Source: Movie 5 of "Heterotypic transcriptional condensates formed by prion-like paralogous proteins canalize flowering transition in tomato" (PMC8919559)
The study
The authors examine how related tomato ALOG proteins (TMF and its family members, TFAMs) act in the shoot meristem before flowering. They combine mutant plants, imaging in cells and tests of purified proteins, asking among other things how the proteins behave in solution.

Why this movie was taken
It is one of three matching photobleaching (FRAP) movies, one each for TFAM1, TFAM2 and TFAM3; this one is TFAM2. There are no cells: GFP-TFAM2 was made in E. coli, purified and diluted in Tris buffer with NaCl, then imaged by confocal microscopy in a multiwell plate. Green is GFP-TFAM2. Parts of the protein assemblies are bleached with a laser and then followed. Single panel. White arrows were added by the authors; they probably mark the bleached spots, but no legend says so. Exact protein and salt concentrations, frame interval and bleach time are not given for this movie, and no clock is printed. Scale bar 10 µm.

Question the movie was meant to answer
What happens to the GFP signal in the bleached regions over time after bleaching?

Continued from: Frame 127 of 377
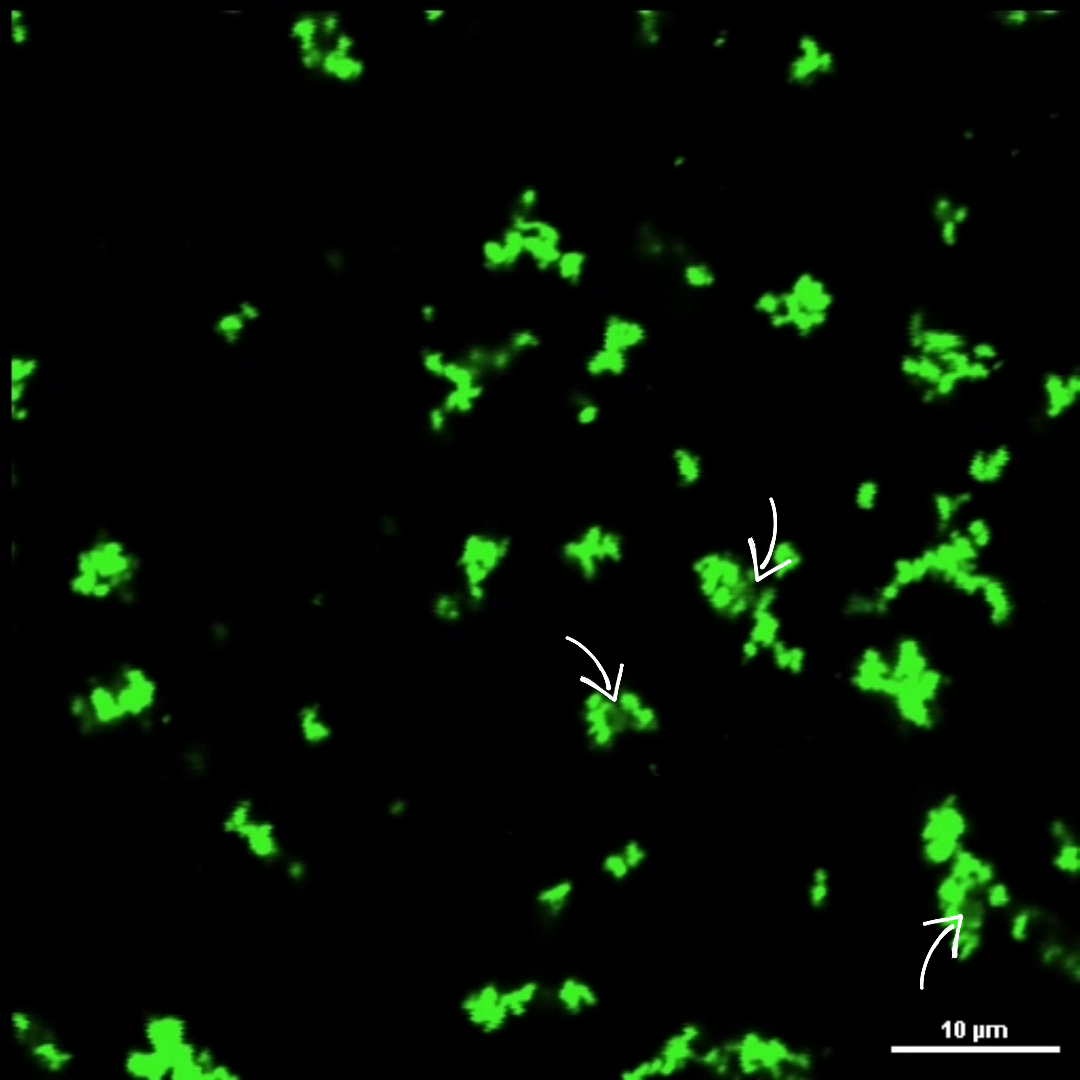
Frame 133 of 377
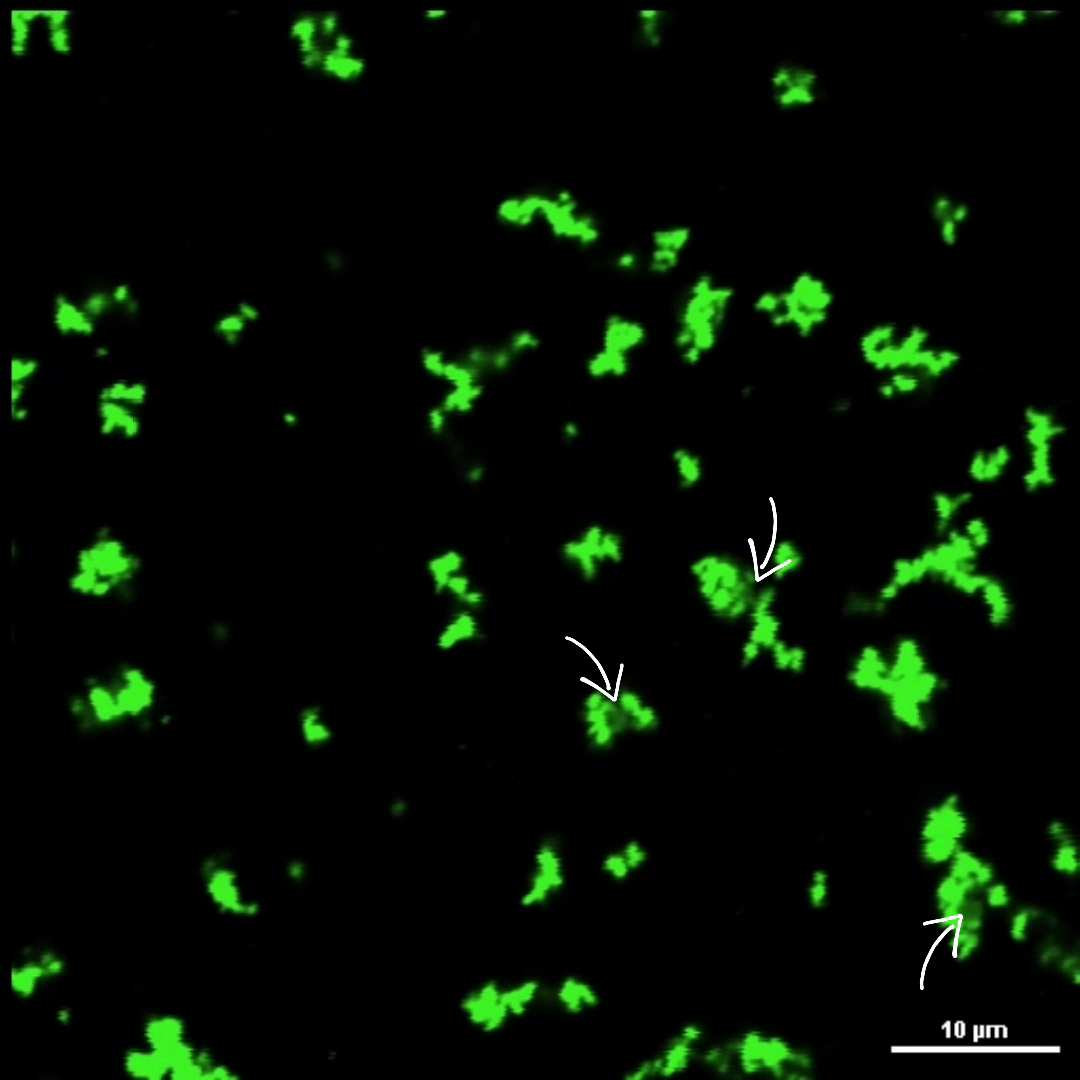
TFAM2 shows no measurable further exchange over these six frames: each gap holds its partly regained, still dim signal at frame 133, and the lobes around it are unchanged. So short a stretch of a slowing recovery would hide any small gain. The lobed body that came to rest above the uppermost bleached site also holds its outline, which supports adhesion to the well bottom.

The free clusters behave as branched three-dimensional bodies turning through the thin optical section. The arched assembly thins to faint pieces by frame 130, shows only one bright arm at 131, and is an elongated chain by 133. This probably reflects tilting of one connected structure, because the protein would hardly dissolve and rebuild so quickly while the attached clusters beside it stay unchanged. Fragments between it and the resting clusters give way to an elongated body by 133, probably another cluster moving into focus.

To the left of the bleached sites, a compact cluster and its fainter companion become two clearly separated bright pieces. They may have come apart, or may still be joined out of plane.

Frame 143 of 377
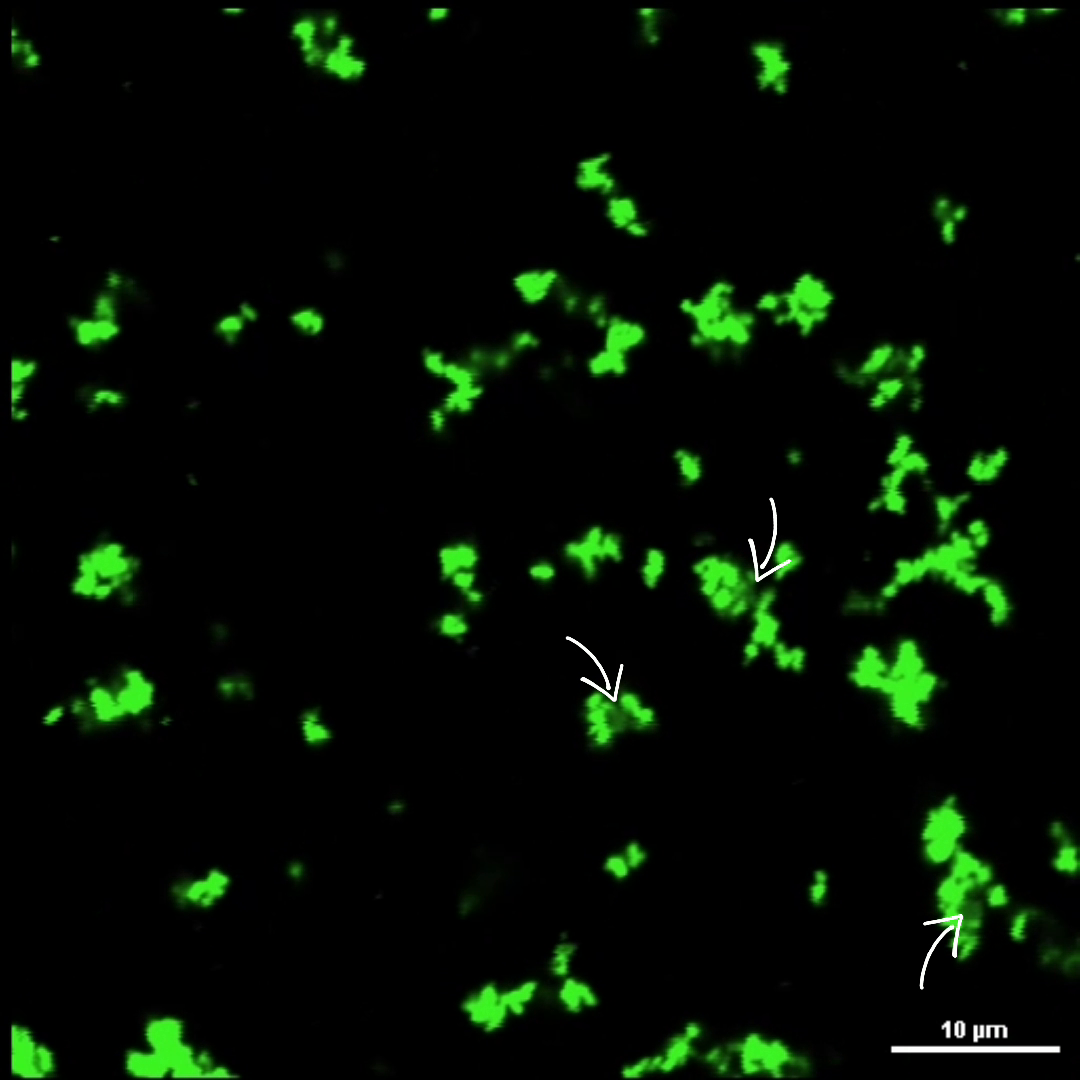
TFAM2 exchange in the three bleached regions remains too slow to see over ten frames. Their signal at frame 143 nearly matches that at frame 133, about a third of what was lost, and the bordering lobes are unchanged. Most of the displayed signal is still missing, so a large bound fraction remains likely. Small clusters near the uppermost assembly come and go without reaching its gap.

The free clusters keep turning and drifting as intact bodies. The elongated one beside the resting lobed cluster becomes broad and star-like by frame 136 and stays close to its neighbour through 143, probably having rotated to show another face. The two do not merge, and adhesion cannot be judged yet. The chain-like assembly breaks into pieces at frame 138, looks continuous again at 140 and has moved toward an attached cluster by 143, which fits a connected structure tilting through the focal plane.

The two pieces left of the bleached sites dim at frame 135, form mainly one body at 136 and lie closer together at 143. This weakens the earlier suggestion that they had come apart; they are more likely linked out of plane.

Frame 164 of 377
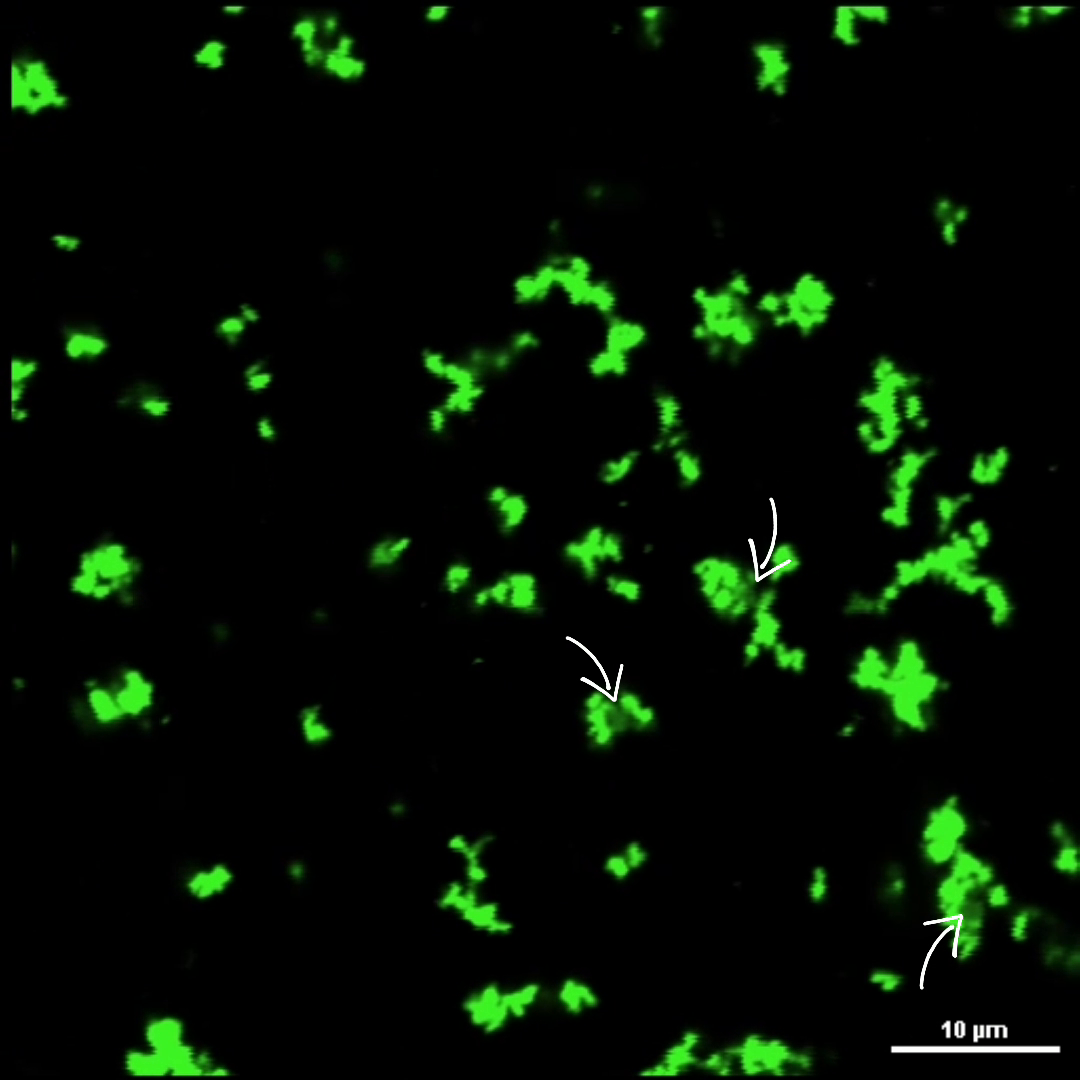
Several free TFAM2 clusters are being captured, while protein exchange within the bleached ones creeps on: all three gaps are slightly brighter at frame 164 than at 143, at about a third of the lost signal, and their bordering lobes are unchanged.

The clearest capture is in the upper centre. A compact body with faint pieces beside it becomes a continuous arched chain by frames 147 to 150, then keeps its position through 164, with one end against an attached cluster. It probably tilted into the focal plane and stuck, to the cluster, the well bottom or both. Its lobes stay distinct, so if the clusters have joined, they did so without coalescing. Above the large branched assembly a large curved body settles by about frame 150. A slimmer one below it fixes its lower end, while its upper part leaves focus at 157 and returns by 164, as if held at one end. The star-like cluster stays beside its neighbour, making loose attachment more likely.

Other clusters remain free: one tumbling above the arched chain leaves focus after frame 157, and the pair left of the bleached sites rearranges by 161.

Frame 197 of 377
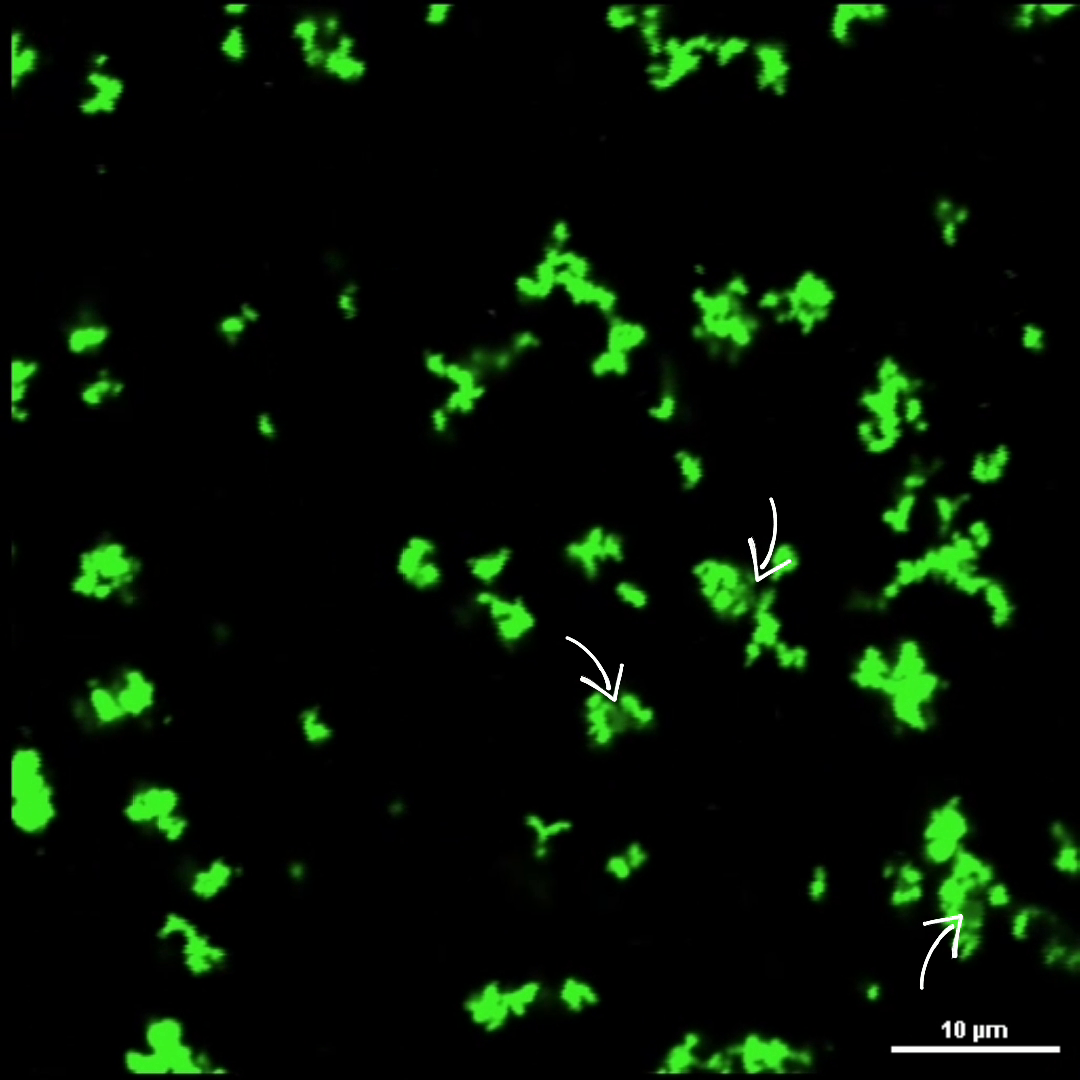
TFAM2 exchange in the bleached regions is close to levelling off: all three gaps at frame 197 hold about a third of the lost signal, scarcely more than at 164, with their bordering lobes unchanged. A cluster passes close to the middle bleached site around frame 175 and is gone by 186, and another brightens beside the lowest one, yet neither gap jumps, so the slow rise does not come from clusters landing nearby.

Capture of free clusters continues. To the left of the bleached sites, a faint body becomes compact by frame 169 and then stays put, probably stuck to the well bottom. The arched chain holds its place, with a small lobe at its apex from about 169. The star-like cluster now stays still, making firm attachment more likely.

The slim body above the large branched assembly rocks on its anchored lower end: its upper part leaves focus around frames 172 to 175, is back by 180 to 190 and fades again from 193. Elsewhere, a branched assembly below the bleached sites bends through several outlines and drops in and out of focus, as a tumbling or somewhat flexible aggregate would.

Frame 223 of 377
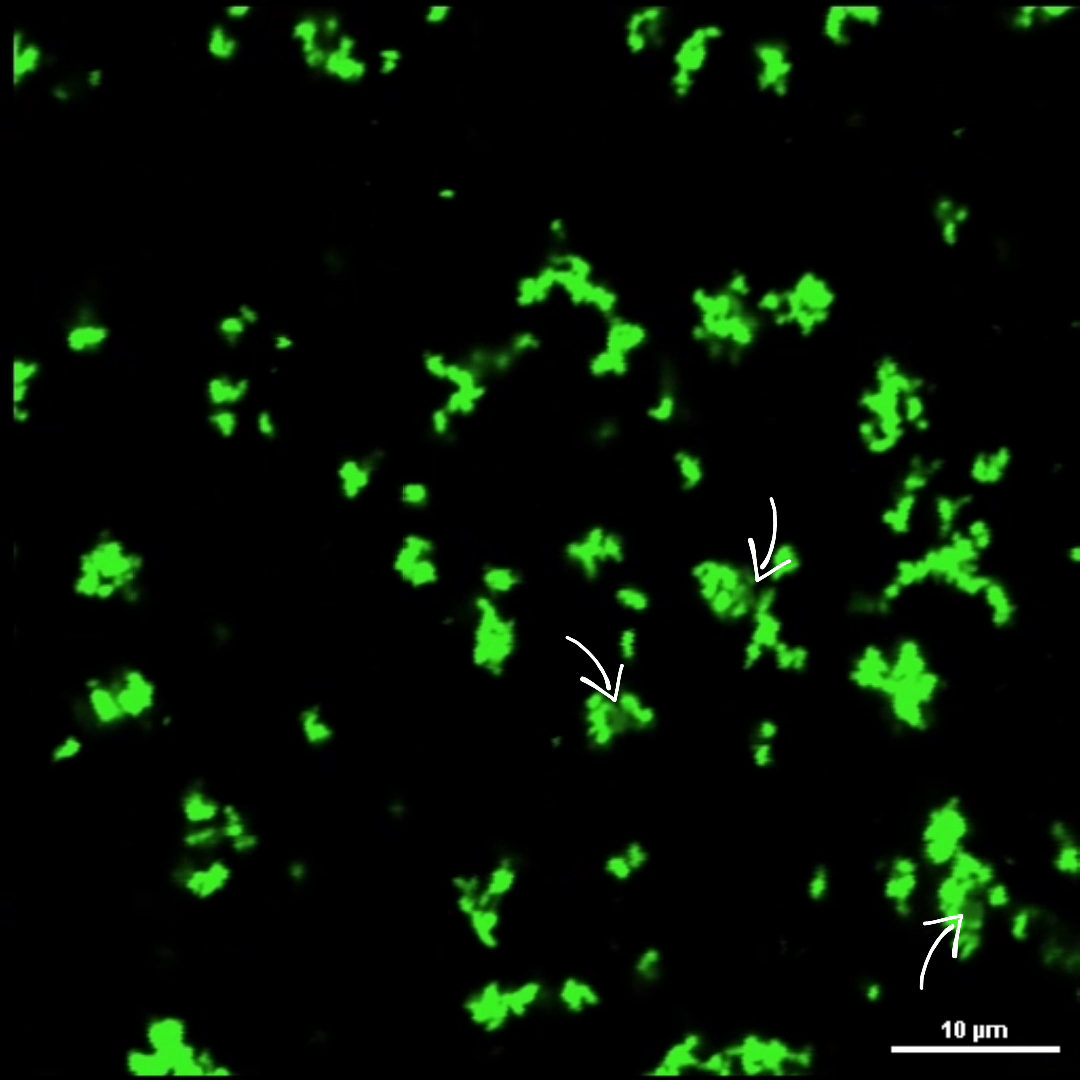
TFAM2 exchange in the three bleached regions has slowed so far that frames 197 and 223 look alike: the gaps remain at about a third of the lost signal, with the same lobes around them. A cluster next to the lowest site becomes brighter and more compact, but the gap does not follow, so this neighbour is not visibly feeding it.

Capture of free clusters continues. Left of the bleached sites, the lower member of the mobile pair swings upright by frame 201 and then holds that pose, probably now anchored. Farther left, a faint elongated body at frame 201 is replaced by a compact one by 206 that stays put, probably the same cluster sticking to the well bottom. Proximity does not guarantee binding: an elongated cluster lies beside an attached one at frame 214 and is gone by 219.

The upper part of the arched chain leaves focus at frame 206 and is back by 214, so it rocks on its attachments rather than being rigidly held. At the far left edge, a large cluster changes outline and leaves by frame 214, showing that size alone does not ensure attachment.

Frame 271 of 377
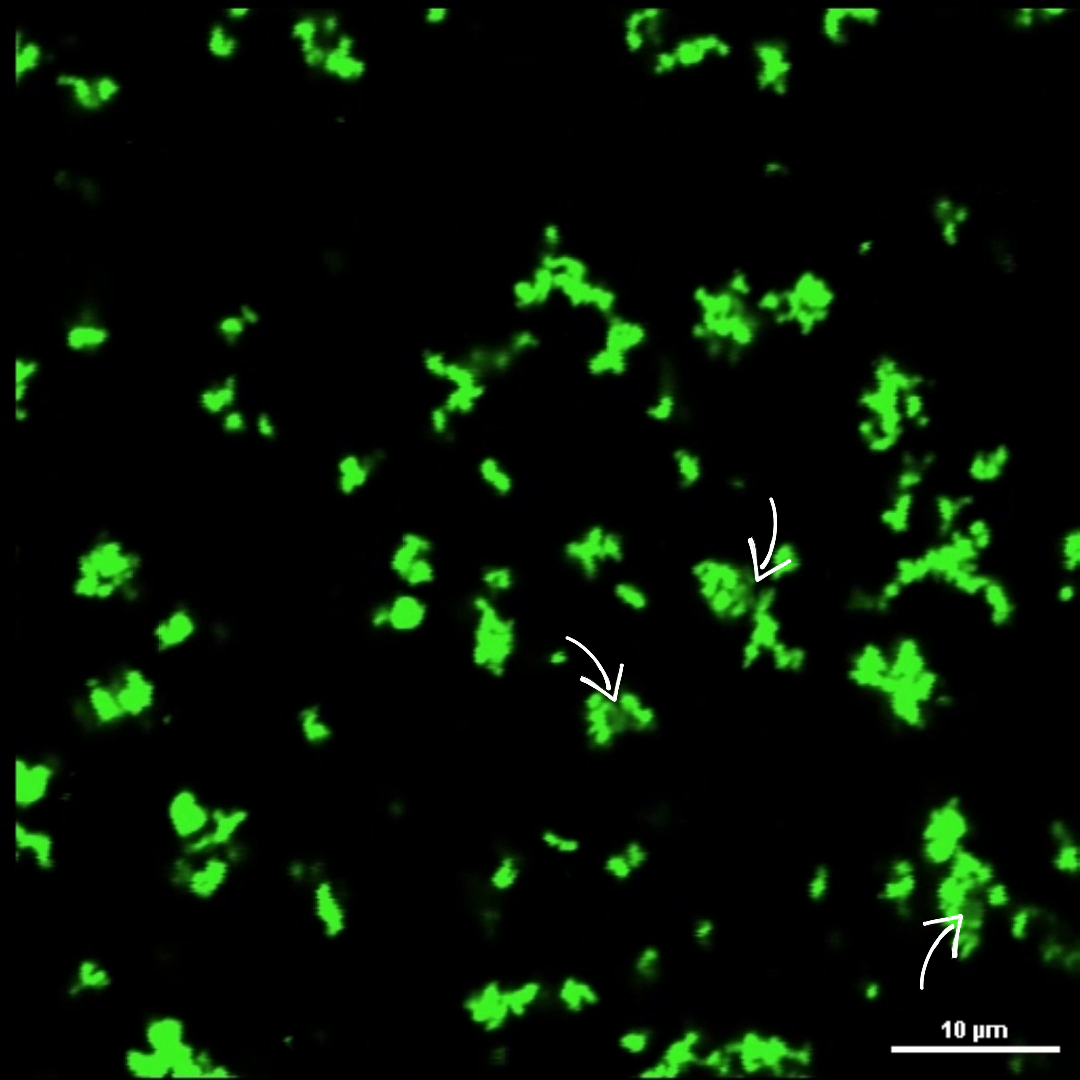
TFAM2 exchange within the bleached clusters is down to a trickle: the middle and lowest gaps gain only slightly between frames 223 and 271, the uppermost does not clearly change, and the bordering lobes are the same. Well over half of the lost signal is still missing, which favours a substantial bound fraction beside the mobile one.

Meanwhile, capture of free clusters continues. A large one enters at the left edge by frame 231 and has settled there by 239. At lower left, a cluster that had been tumbling nearby locks beside a smaller attached one by 231 and then keeps its pose, its parts still distinct. Farther up, a compact body stops below an attached cluster by 255 and stays. Its rounder outline may be an end-on view, since a projection remains.

Attachment can also be partial. A cluster near the top edge swings repeatedly between upright and nearly horizontal without leaving its place, as if tethered at one point. Below the middle bleached site, a branched cluster is reduced by frame 227 to one bright arm that stays put, so the rest probably tilted out of plane; the small attached pair beside it remains.

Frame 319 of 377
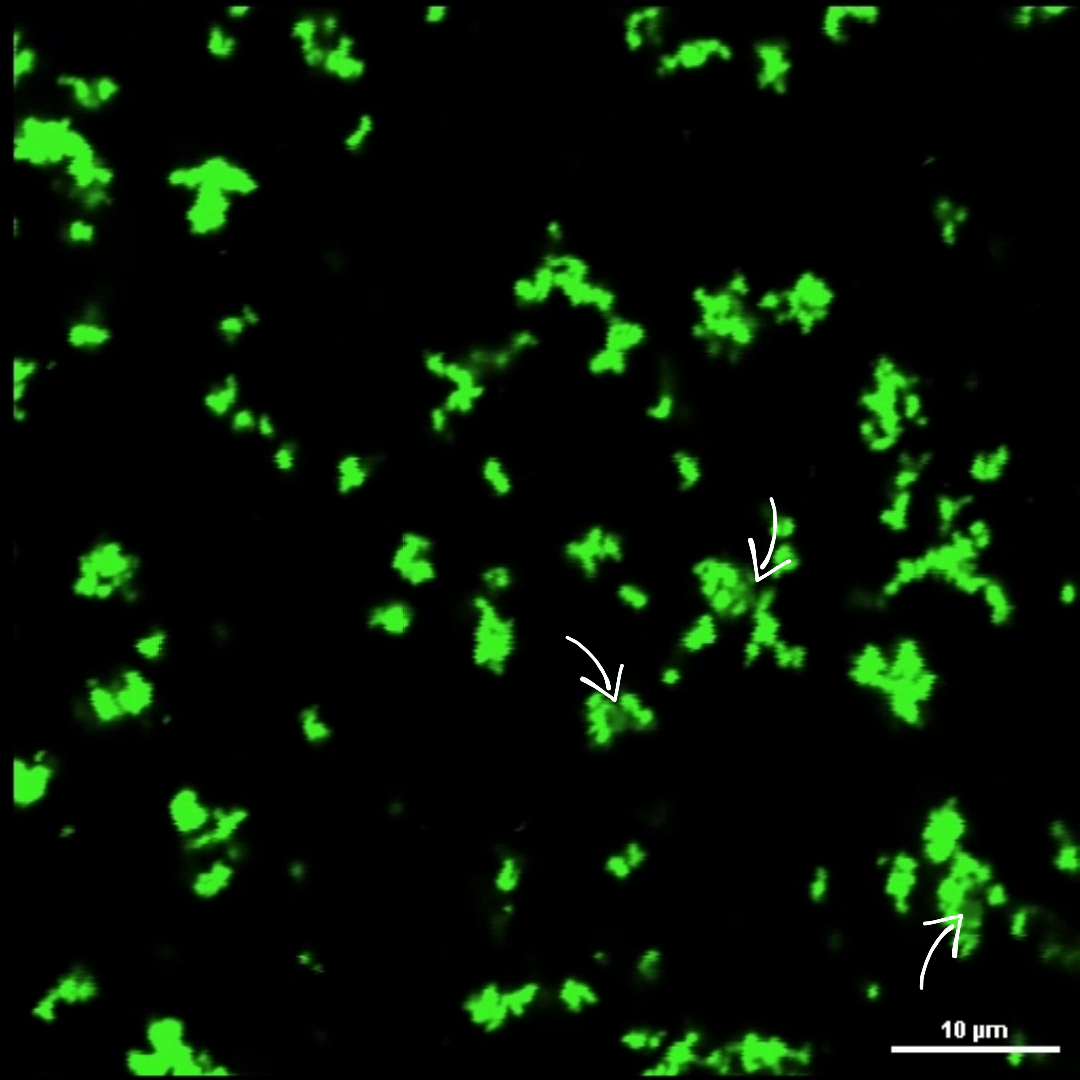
TFAM2 exchange continues only very slowly: by frame 319 the gaps hold roughly 35 to 40% of the lost signal, little more than at 271, with the same bordering lobes. A free cluster has come to lie against the lower side of the uppermost bleached assembly by frame 311 and is still close at 319, with its shape altered. The gap there rises slightly, but so gradual a change does not show the newcomer feeding it. The cluster may be adhering or only resting nearby.

Large aggregates are still arriving from solution. One appears at full size in the upper left by frame 279, so it sank or drifted into focus rather than growing there. It turns with little displacement until about 303, then keeps a mushroom-like outline through 319, as if first held loosely and then at more points. A second has settled near the left edge by 311. Neither rounds up.

The compact body that stopped below an attached cluster by 255 now looks smaller and more elongated, supporting the end-on explanation and suggesting it can still pivot.

